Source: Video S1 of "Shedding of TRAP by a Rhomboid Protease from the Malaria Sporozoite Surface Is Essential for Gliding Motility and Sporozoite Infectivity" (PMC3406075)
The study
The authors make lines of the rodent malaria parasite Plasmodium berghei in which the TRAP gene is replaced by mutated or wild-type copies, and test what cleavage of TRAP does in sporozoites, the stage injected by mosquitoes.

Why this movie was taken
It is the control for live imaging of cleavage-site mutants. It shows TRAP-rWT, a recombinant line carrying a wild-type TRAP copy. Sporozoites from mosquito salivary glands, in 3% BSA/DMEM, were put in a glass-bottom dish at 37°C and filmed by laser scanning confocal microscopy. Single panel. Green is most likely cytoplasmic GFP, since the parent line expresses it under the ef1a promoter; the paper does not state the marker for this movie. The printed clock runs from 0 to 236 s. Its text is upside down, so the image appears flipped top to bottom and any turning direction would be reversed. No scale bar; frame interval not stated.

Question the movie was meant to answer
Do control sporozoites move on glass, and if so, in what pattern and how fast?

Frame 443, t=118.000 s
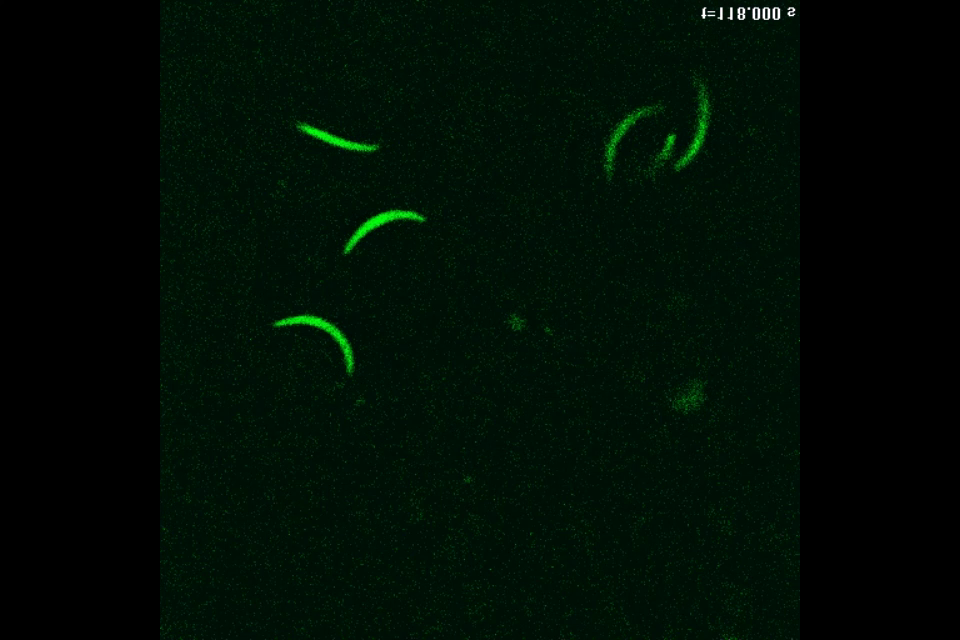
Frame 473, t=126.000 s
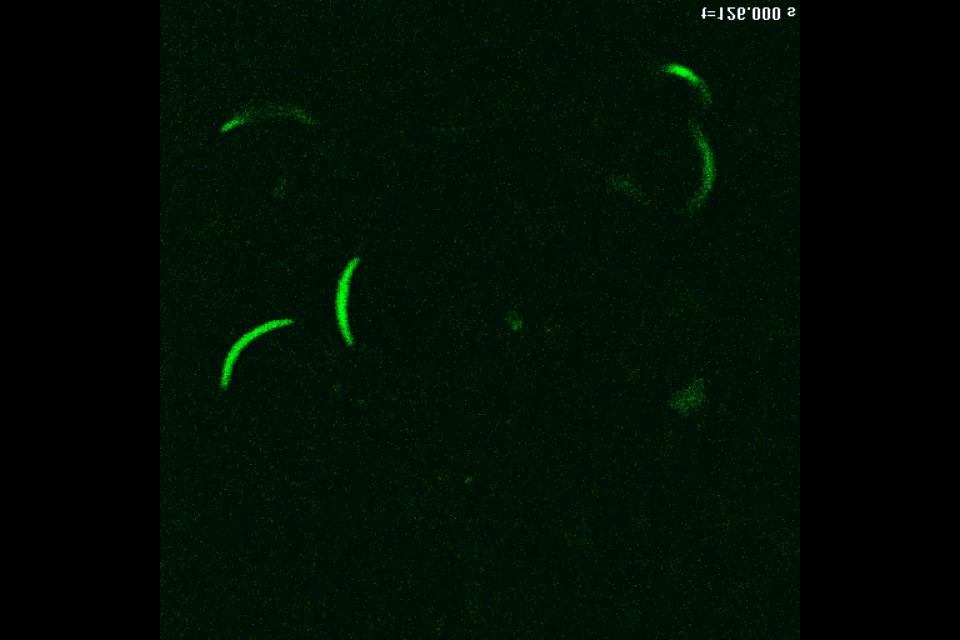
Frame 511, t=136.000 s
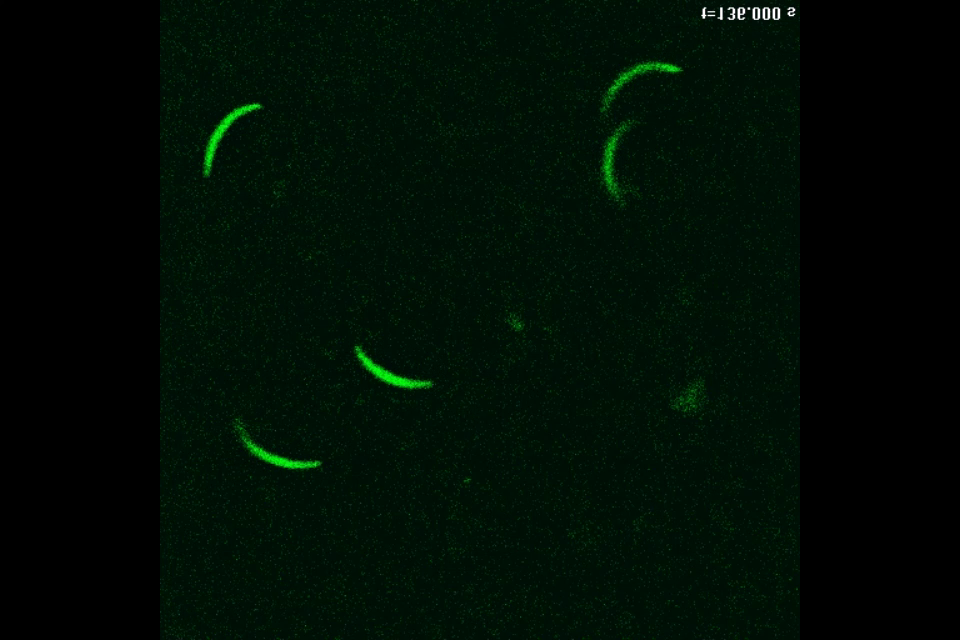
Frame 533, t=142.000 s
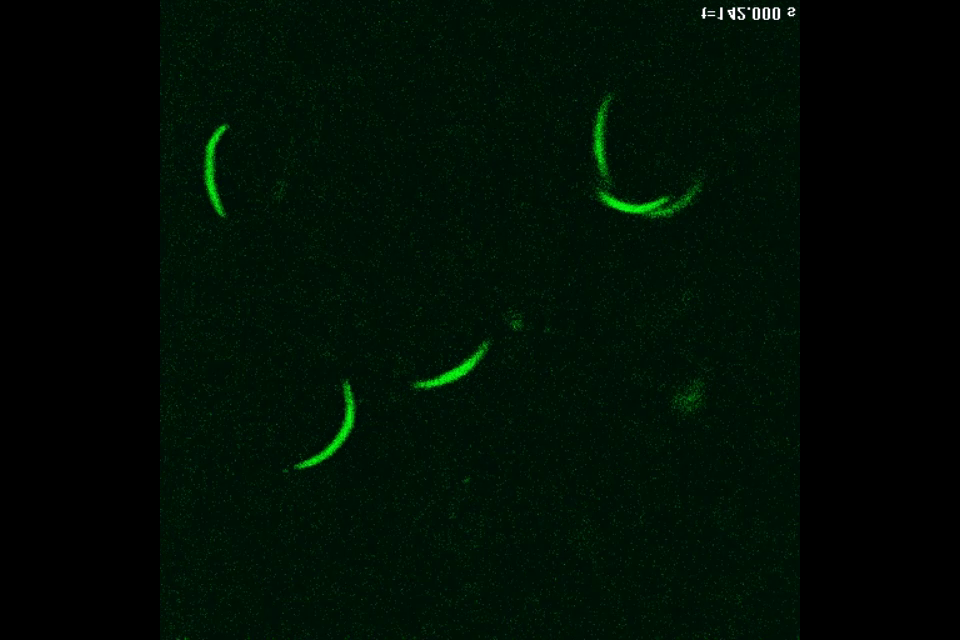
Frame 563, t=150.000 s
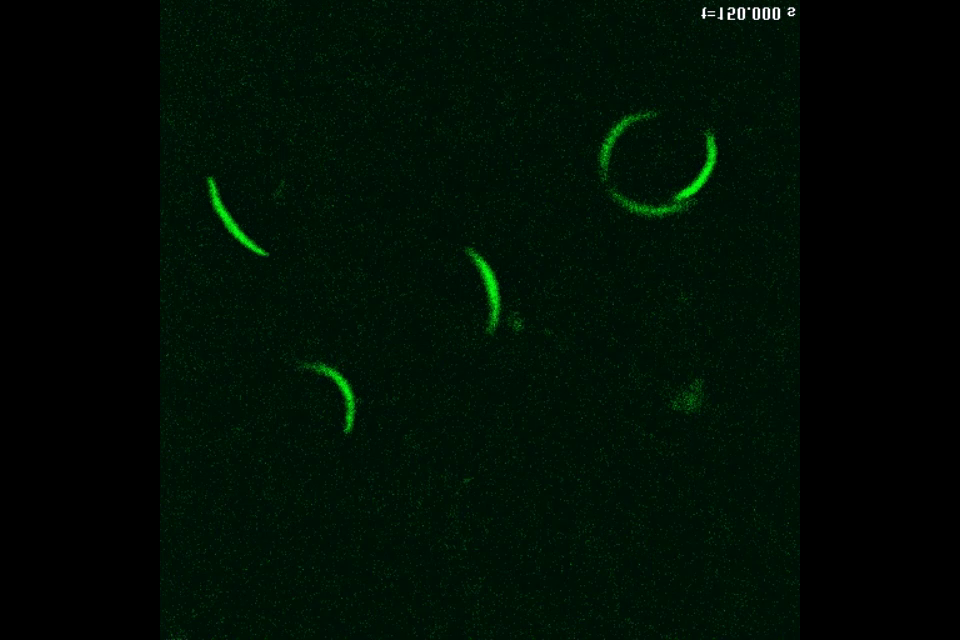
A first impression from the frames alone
One flat, gliding sporozoite changes its in-plane curvature nearly twofold within a lap, and its circle shifts. Seen: the body is a deep crescent at 118 s, clearly flatter at 126-136 s while much of it stays sharp, and deep again by 148 s. By rough eye estimate the radius of curvature grows from about 0.6 to about 1 body length and returns. Its later circle lies lower than its earlier one by around 0.4 body length, whereas the central cell retraces its own circle. This weakens the notes' picture of a stiff body whose fixed bend sets the path. Inference: either the body flexes, or it partly rolls so its projected bend falls. In both cases curvature varies during gliding and may let a circling cell explore new ground.

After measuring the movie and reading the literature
A gliding malaria parasite temporarily flattens its crescent
One control sporozoite circling on glass flattened its crescent by about a third for roughly 15 seconds, followed a matching wider path, then bent again and circled about a third of a body length away; a second control cell did so more strongly, and brief straightening of gliding sporozoites is already in print.

Two things cannot be settled here. There is no z-stack, so a compound tilt of the target cell is not excluded, and there is no adhesion marker, so the trigger is inference. My strict test for a sustained flat glide also failed for the target itself.

Control sporozoites circle on glass, and the simple picture is a stiff crescent whose bend sets the circle. The first reader saw one cell flatten and re-bend. It did. At 100-118 s its body fits a circle of 51 px radius; in four full-contour images at 124-134 s it fits 67.5; by 144-148 s it is back to 48-55. That is a third to a half, not twofold. Path radius measured without the body fit agrees, 53, 71 and 58 px, and the circle moves 0.36 body length, while the central path stays within about 4 px.

Is it unbending or rolling? Rolling about the line between the tips leaves their distance alone. Measured without the fit, that distance rises 4% in the target at four thresholds, but only 2% if the shorter-contour images at 130-132 s are kept, and mask area falls 4-6%. So unbending is favoured, not proven. The upper-left control cell is clearer: tips 10-12% farther apart, path radius 39 to 104 px, held for 1.6 body lengths. It is the only one of 11 control tracks to pass strictly; with the target, 2 of 11. In the mutant movies one TRAP-VAL cell clearly bends in plane and one TRAP-FFF cell weakly; another FFF cell looks like rolling.

Across 14 windows in 9 tracks, path radius follows body radius (Spearman 0.89; 0.95 within tracks, only 8 windows). Seen at onset: the front tip dims at 120-122 s, then advances while the rear barely moves. Inferred: the tip re-adhered farther out and stretched the body. Flatness outlasts rear release by about 10 s, so brief sticking is not all of it. Exploration as a benefit is untested.

The source paper lists bending and flexing for mutants and measures no curvature; Fig 3B shows displaced control rings and Fig 6B displaced trails. The nearest paper, on LIMP, already describes straightening at constant length, including in some wild-type cells. Microtubule mutants already link curvature to circle size. What remains is the sustained coupling within one lap, in two tracks. Münter 2009 was not read. I score it as a real, modest case of known flexibility.

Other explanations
1. Roll or compound tilt with roll in the target: FOR tip dimming at onset, area down 4-6%, contour loss at 130-132 s, only 4% chord gain. AGAINST chord gain at every threshold and a bright mid-body in most flat images. Pure roll is disfavoured; compound tilt needs z-stacks, which do not exist. 0.2. 2. Defocused tips biasing fits: real at 120-122 and 136 s, but those images are excluded and the fit-free path also widens. 0.03. 3. Fit noise: 0.01; shift 16 px against SD 2.4-3.1, independent path agrees. 4. Nearby central cell triggers it: near at 120-124 s without visible overlap; untestable with one event. 0.05. 5. Active steering or exploration: displacement seen, purpose untested. 0.05. Mechanism rivals overlap, so values are not meant to sum to one.

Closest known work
Nearest: PMC5438254 (LIMP, eLife 2017; opened): rear fails to detach while front moves, with transient loss of curvature and straightening at unchanged body size; fewer than 22% of wild type show one or more such event in 100 s. Same: unbending at constant length, wild type included. Left as new: flatness held for 10-15 s while both tips move, with matching path radius and displaced circle (not described in the passages I read). It credits Münter 2009, not opened. PMC6669926 (opened): more curved mutant lines glide in tighter circles; between lines, not within a lap. PMC12583564 (opened): dramatic curvature changes in 3D matrix. PMC4594146 (opened): track curvature changes near vessels in skin; body curvature not in passages read. PMC12884444, PMC3116815, PMC8033522, PMC12606807 (opened by keyword): no matching measurement found.

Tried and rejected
Held frames removed. Images with defocused tips excluded from means. First path-body correlation (0.88) shared the body fit, so it was replaced by an independent one (0.89). Strict sustained-run test failed for the target. Other flat runs in 3 tracks travelled only 0.2-0.4 body length and were not counted. Central-cell variation (CV 0.12) is near step noise (0.09) and not counted. FFF upper cell not counted because roll fits. Speed dependence: none. Pixels only; no scale bar.

